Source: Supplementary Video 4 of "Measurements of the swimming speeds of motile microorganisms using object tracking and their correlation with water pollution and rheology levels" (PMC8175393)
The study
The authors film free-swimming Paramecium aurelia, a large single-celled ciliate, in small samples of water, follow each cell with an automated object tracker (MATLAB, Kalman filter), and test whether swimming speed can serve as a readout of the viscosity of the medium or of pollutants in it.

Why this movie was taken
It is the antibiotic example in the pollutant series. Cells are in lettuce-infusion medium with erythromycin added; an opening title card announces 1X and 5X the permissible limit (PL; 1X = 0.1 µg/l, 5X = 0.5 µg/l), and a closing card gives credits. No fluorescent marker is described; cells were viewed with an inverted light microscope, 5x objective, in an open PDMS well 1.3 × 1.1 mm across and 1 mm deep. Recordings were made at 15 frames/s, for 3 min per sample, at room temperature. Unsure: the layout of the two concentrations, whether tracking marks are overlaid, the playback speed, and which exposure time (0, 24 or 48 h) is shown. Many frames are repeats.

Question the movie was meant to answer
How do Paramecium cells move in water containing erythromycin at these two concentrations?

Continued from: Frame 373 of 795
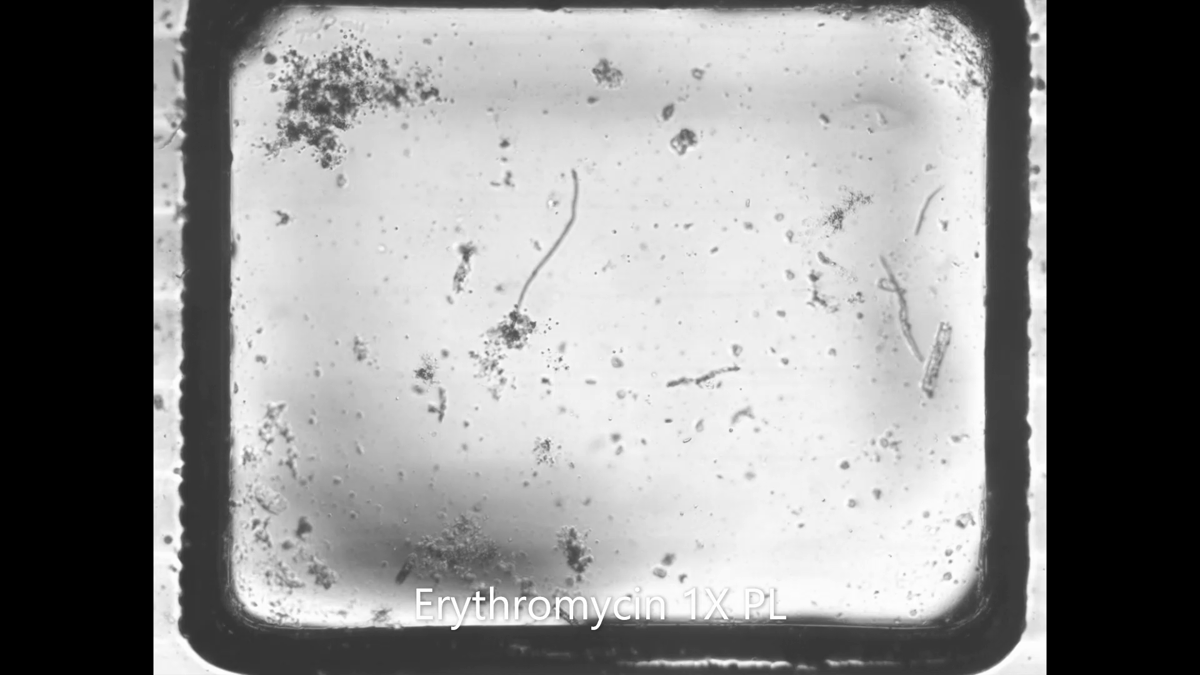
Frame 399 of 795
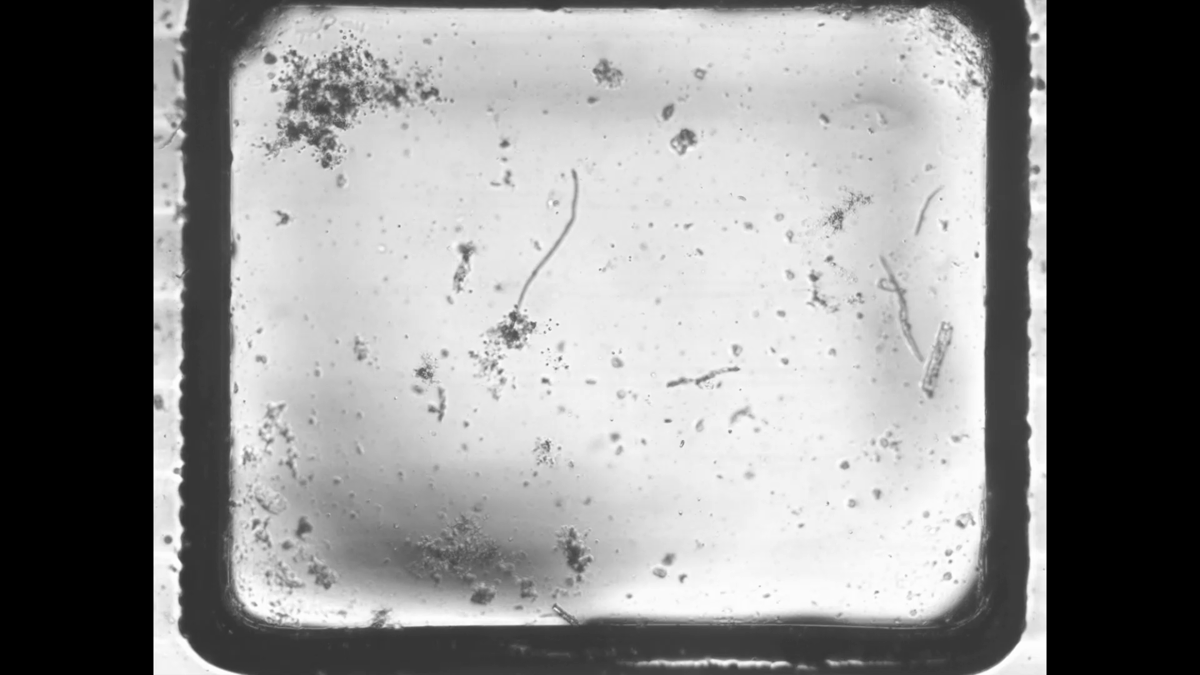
The Paramecium swims past the large floc, reaches the wall and turns against it, so its forward run ends but its movement does not. It covers about 80 µm in the first 12 frames, roughly along its long axis. Its leading end then meets the wall beside a small clump already lying there, and over the last 14 frames its rear end still comes forward by about 40 µm while its outline shortens and sinks to a low strip along the wall. The cell is probably pitching or swinging round to follow the surface, or its front is passing out of sight at the wall's edge.

This is its second visit to a wall in the 1X medium, and again progress gives way to turning on arrival, which favours obstruction or steering over a drop in ATP. No backing is visible this time, although a brief calcium-driven reversal could be hidden. The cell moves across the clump without being held by it, so thigmotactic attachment to the debris is not supported, but the recording is too short to exclude it.

The rod and clump uncovered along the same wall as the caption leaves stay fixed, so they are probably debris, not newly arrived swimmers.

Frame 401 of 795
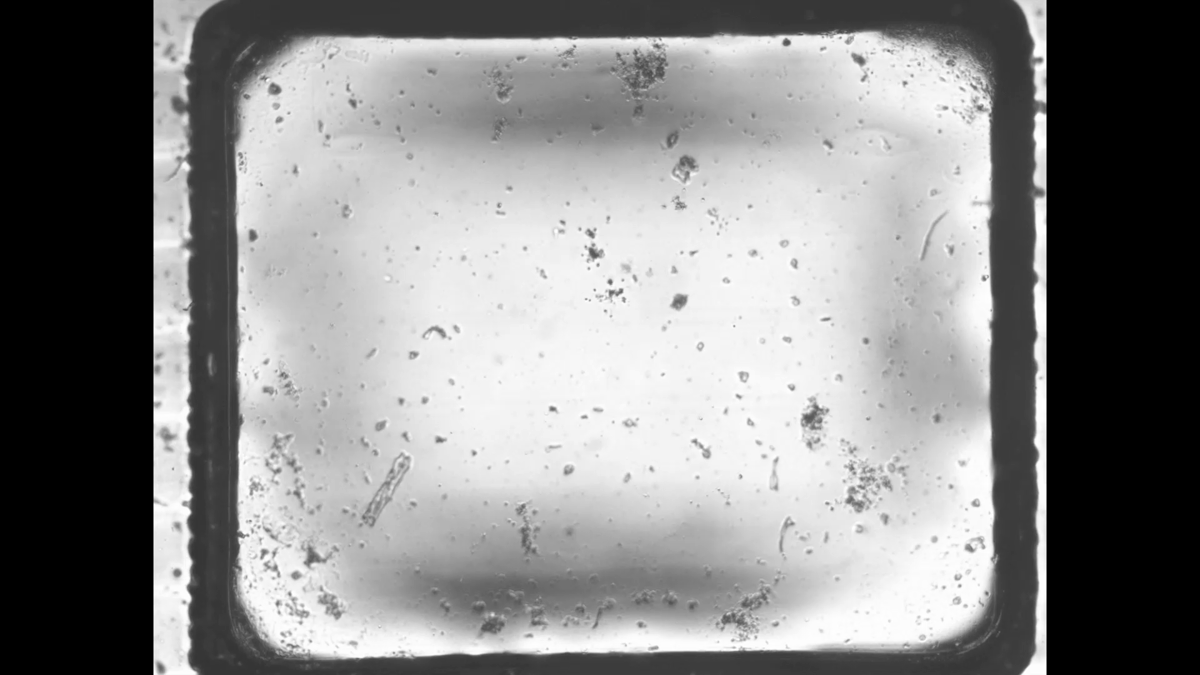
The Paramecium seen at the wall has not reacted or swum away. The movie has cut to another recording, so its track ends here and no speed should be measured across the break. This is probably the 5X sample, but no caption confirms it.

Much of the material fixed to the floor and walls returns in the same pattern, shifted together by about 45 µm, so the same well was apparently reused. This supports reading the pale oval near the corner as debris. The large flocs and long filament are gone or displaced and others lie elsewhere, suggesting the liquid was exchanged or stirred. Walls are therefore matched between recordings, but loose obstacles and bacterial patches are not, and leftover medium or cells could blur a dose difference.

No cell can yet be called swimming. A tapered, vase-shaped body of about 55 to 60 µm matches the earlier swimmer's size, but only sustained movement against nearby debris would identify it.

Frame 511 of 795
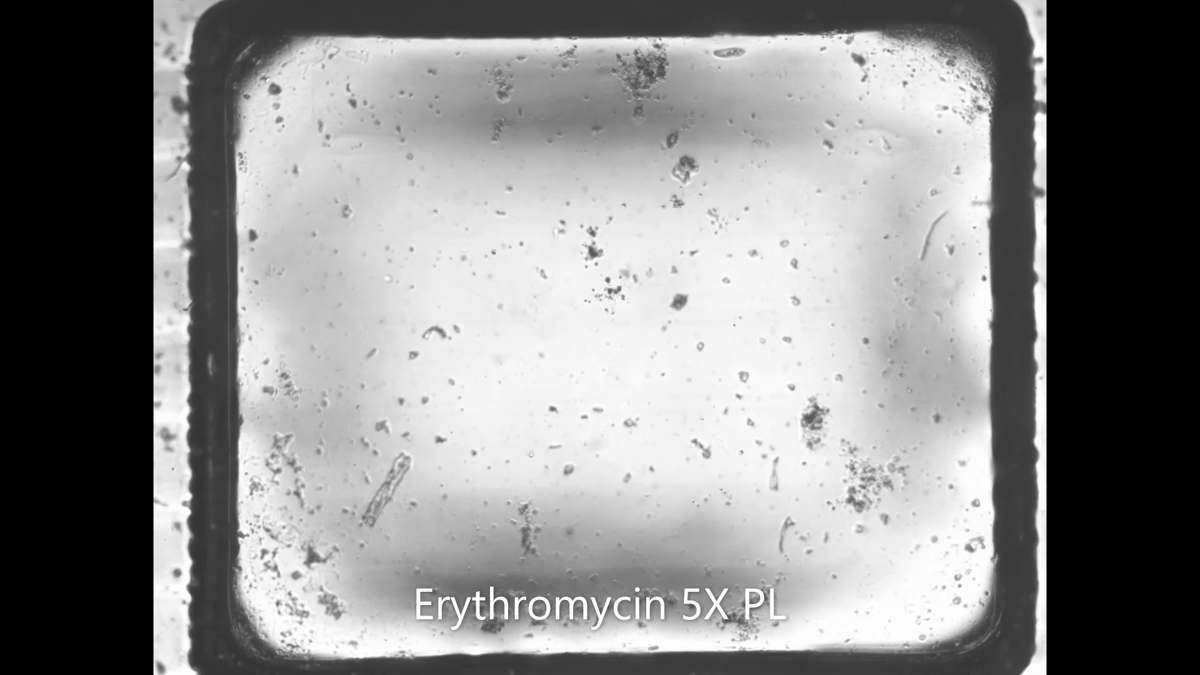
A Paramecium-like swimmer, now confirmed to be in 5X medium, works its way slowly along a wall, so its cilia still drive it at this dose. It begins as a small dark dot near the wall, probably pitched nearly end-on, slips almost out of sight at the wall's edge, and then emerges as a slender body. It advances about 15 to 25 µm per 18 frames along its long axis, easing gradually away from the wall, while nearby flocs stay fixed.

That pace is far below the open-water pace at 1X. It resembles the roughly 20 µm net per 16 frames seen at the wall there, but that cell was backing and turning, whereas this one is moving steadily forward. Drag near the surface, thigmotactic slowing or motion in depth could explain the slow pace, so it is not evidence of an erythromycin effect. No backing is visible, which argues against a sustained calcium-driven reversal.

The vase-shaped body never moves and is probably debris; this swimmer is likewise about 55 to 60 µm long.

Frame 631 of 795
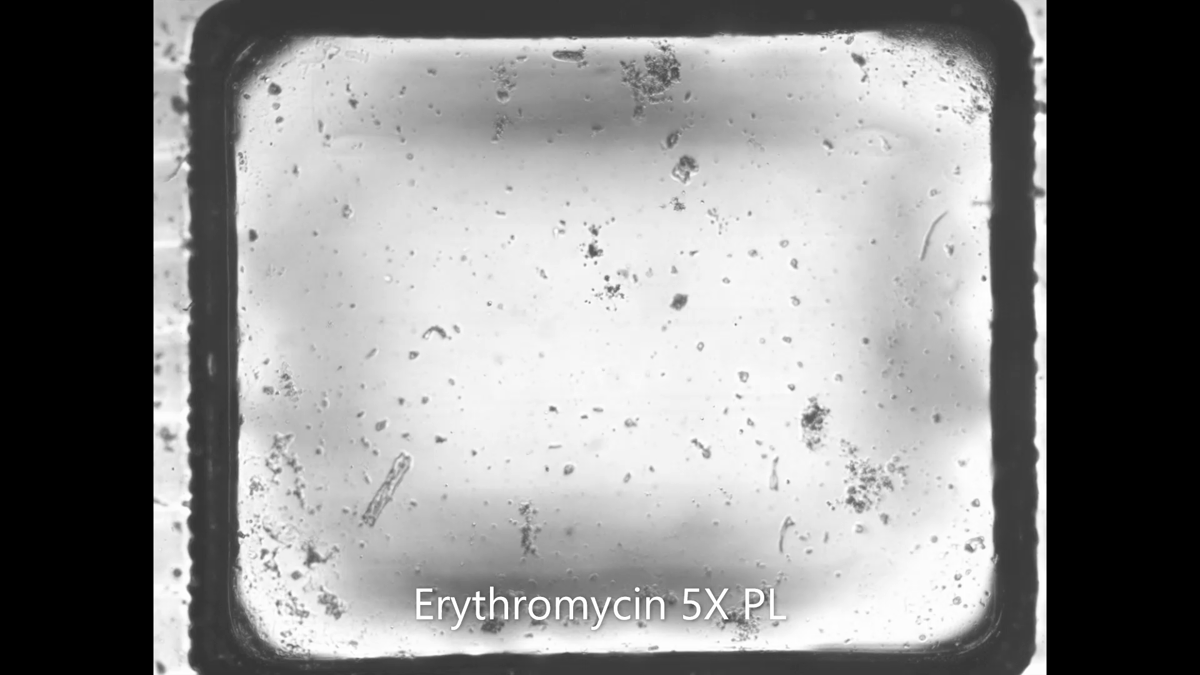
The swimmer in 5X medium keeps following the wall and now goes faster, so its earlier crawl was not a fixed ceiling set by the drug. It advances about 25 µm in the first 20 frames, roughly 40 in the next, about 55 on average as it passes the wall-side floc, and 40 to 60 afterwards, with no visible backing. Variable wall drag, surface interaction, motion in depth or ciliary output could explain this. It is still slower than the open-water swimmer at 1X, but staying within a body length of the wall makes that comparison unfair.

The floc looks looser and slightly displaced after the passage. The cell probably nudged it, or its ciliary currents stirred it, and it did not settle there to feed.

Meanwhile a second body, only about 20 µm long, appears to curve through open water at roughly 90 to 125 µm per 20 frames. It is probably a smaller protist, and tracking it as Paramecium would bias the 5X speeds.

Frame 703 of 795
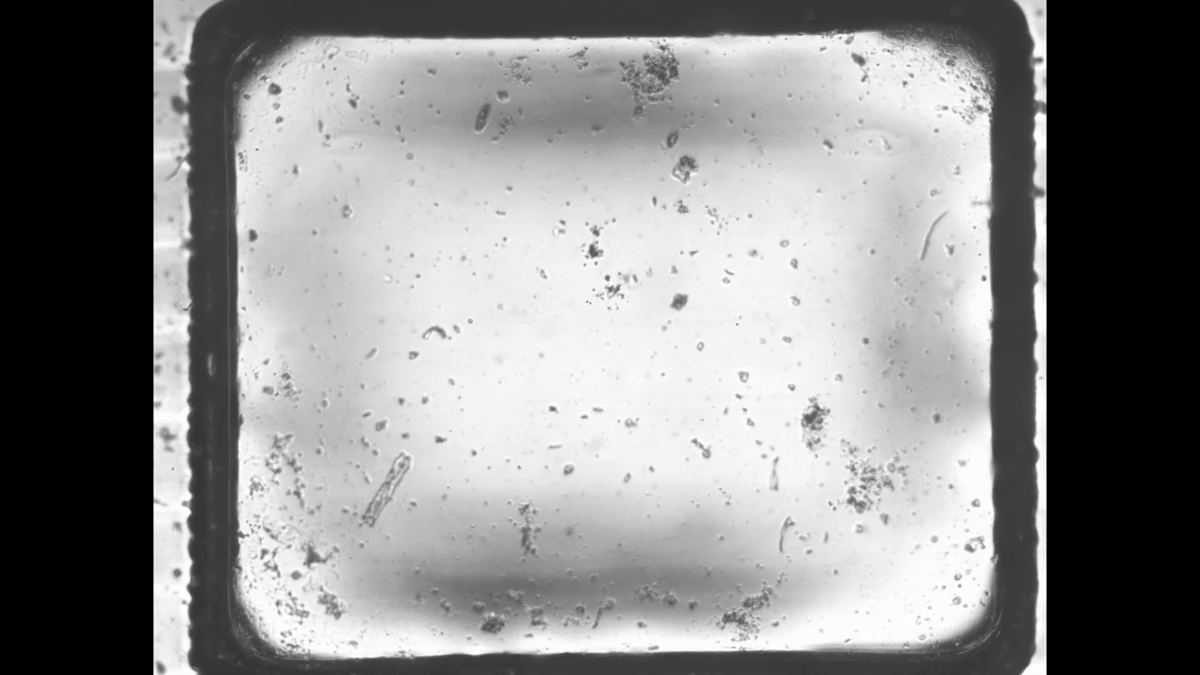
The swimmer in 5X medium steers away from the wall, yet it does not regain the pace seen at 1X. Its heading swings through about 60° while it keeps advancing along its long axis with no visible backing. This looks like gradual steering by unequal ciliary thrust around the body, or deflection by a floc, more than a calcium-driven avoiding reaction. The loose floc beside its path spreads and shifts, so the cell probably pushed through it or stirred it with its ciliary current.

It advances about 45 µm in the first 12 frames, then only 25 to 30 per 12, ending roughly 140 µm from the wall. That weakens my earlier explanation that side-wall drag kept it slow. The 1X swimmer covered 95 to 120 µm per 16 frames. Lower ciliary output is therefore possible, but the cell stays in focus with settled debris, so floor drag or thigmotaxis could also slow it. One cell per dose, with unknown playback speed and exposure time, cannot show an erythromycin effect.

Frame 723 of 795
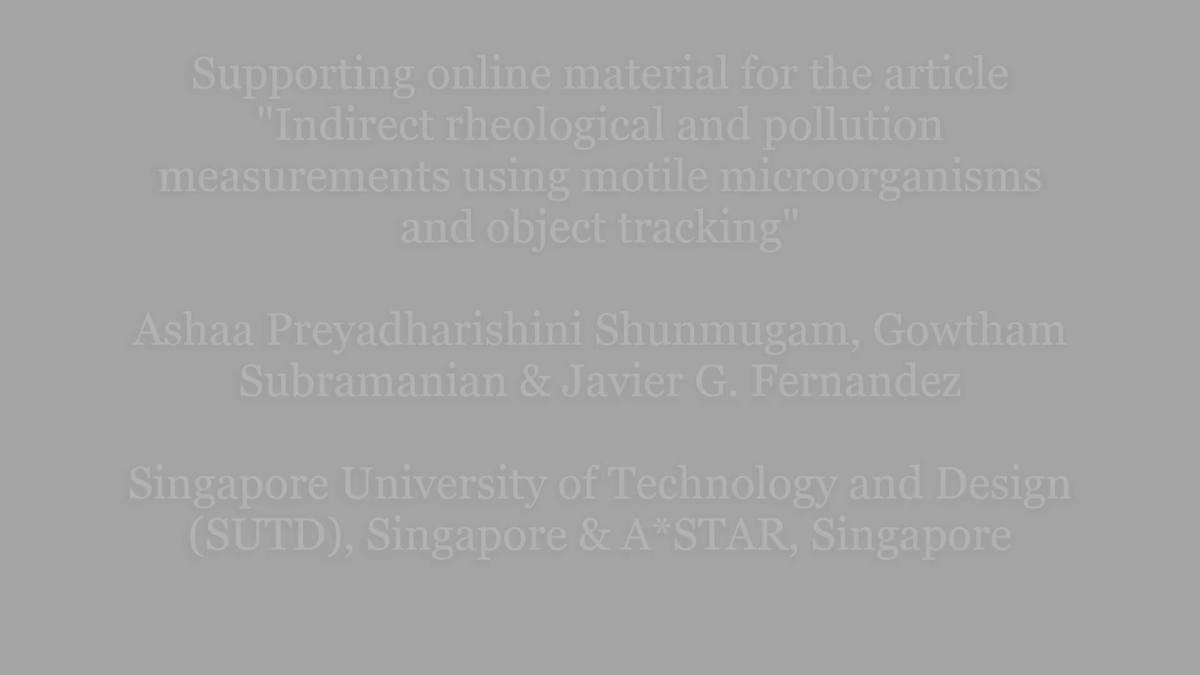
The Paramecium-like swimmer in 5X medium is no longer observable: the recording has given way to the closing credits, so its disappearance is not a stop, an escape or a death. Its track ends clear of the side walls, though perhaps close to the floor, still moving forward.

Taken together, the recordings show that one swimmer at each erythromycin dose kept enough ATP and ciliary coordination to advance and steer. The only backing seen was the 1X cell's brief retreat from a wall, with nothing to suggest prolonged calcium-driven reversal. The 5X swimmer was slower, but it stayed near surfaces, and feeding state or individual variation could also explain the gap. Impaired mitochondrial protein synthesis remains a guess that neither recording tests. Both swimmers were only about half the expected length of P. aurelia, but swimmers in the study's other movies measure much the same against their wells, about 55 to 75 µm. The shortfall therefore probably reflects the strain or my scale, not a different species here or an effect of this drug. Many cells, a drug-free control and known exposure times would be needed to show a dose effect.

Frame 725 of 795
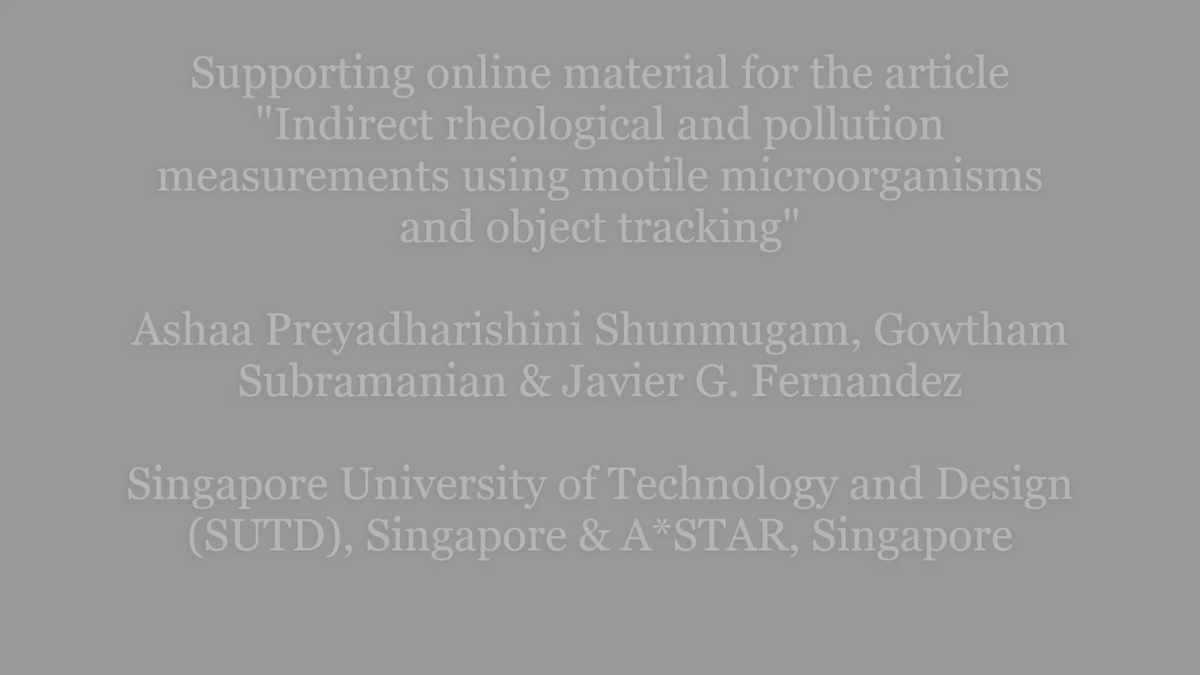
The Paramecium cells remain out of view, and only the closing credits have become more legible, so this interval adds nothing about ciliary beating, steering or erythromycin and should not be counted as time at rest.

The card calls the measurement "indirect", which fits the biology. With coasting negligible, a cell's speed reflects the balance between ciliary thrust and drag, so speed alone cannot say which has changed. Erythromycin this dilute should leave the drag of the medium unchanged, but nearby surfaces can add drag, and the cilia were not resolved here. Recording beat frequency alongside speed would help separate weaker ciliary output from surface effects.

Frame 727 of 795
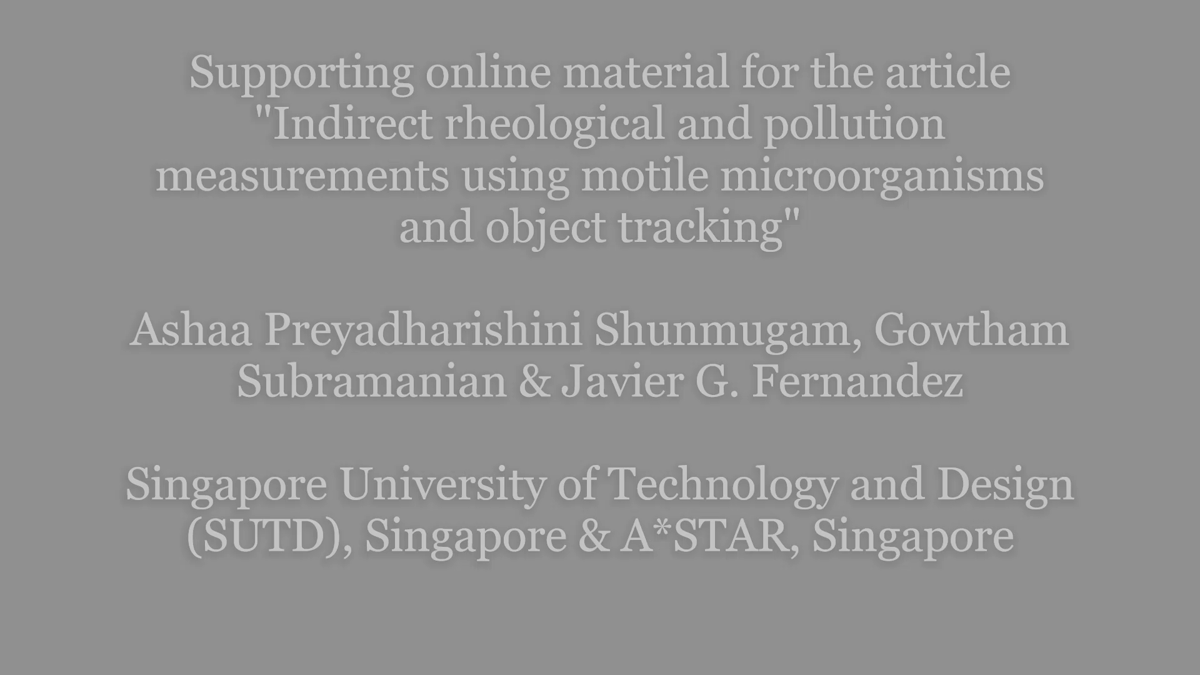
The Paramecium cells are still out of view, and only the credits have become more legible, so this interval shows nothing new about swimming or erythromycin.

One point bears on how sensitive swimming speed could be as a readout. In other work on permeabilized Paramecium, ciliary beating rises with ATP but levels off as ATP becomes plentiful, and in P. caudatum a phosphoarginine system helps keep ATP supplied to the cilia. A modest loss of mitochondrial protein synthesis could therefore be buffered, leaving speed almost normal until the energy supply fell further. The continued swimming seen at both doses thus shows that enough ATP reached the cilia, but not that the mitochondria were unaffected. Equally, the slower 5X swimmer cannot be taken as a sign of mitochondrial damage, since ATP was not measured.

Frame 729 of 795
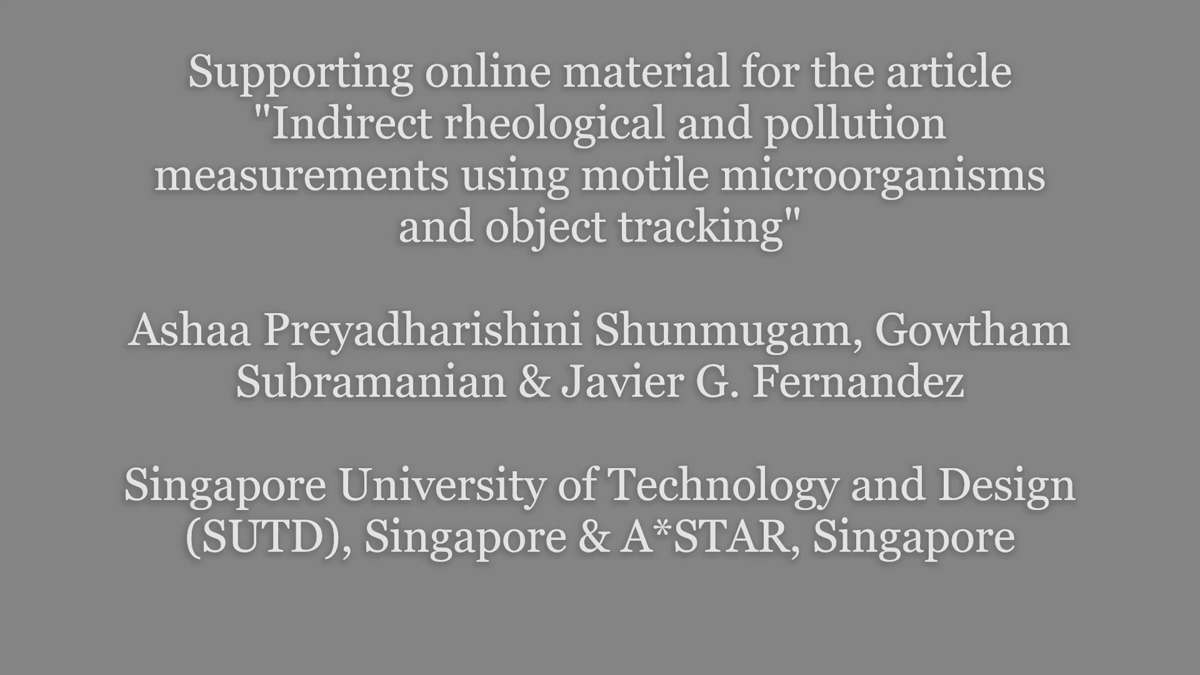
The Paramecium cells are still out of view and only the credits have become sharper, so this interval adds no evidence about ciliary beating, steering or erythromycin.

One limit on the readout remains: a change in speed would not by itself identify its cause. In other work, Paramecium's membrane voltage, and with it ciliary beat frequency and direction, shifts with the potassium and calcium in the medium, and swimming also quickens with moderate warming. If the two samples came from different batches of lettuce infusion, or had stood for different times, their ions or bacteria could have altered swimming without any action of the antibiotic. Whether they differed in this way is unknown. The slower 5X swimmer therefore remains an observation about one cell near surfaces, with no mechanism assigned.

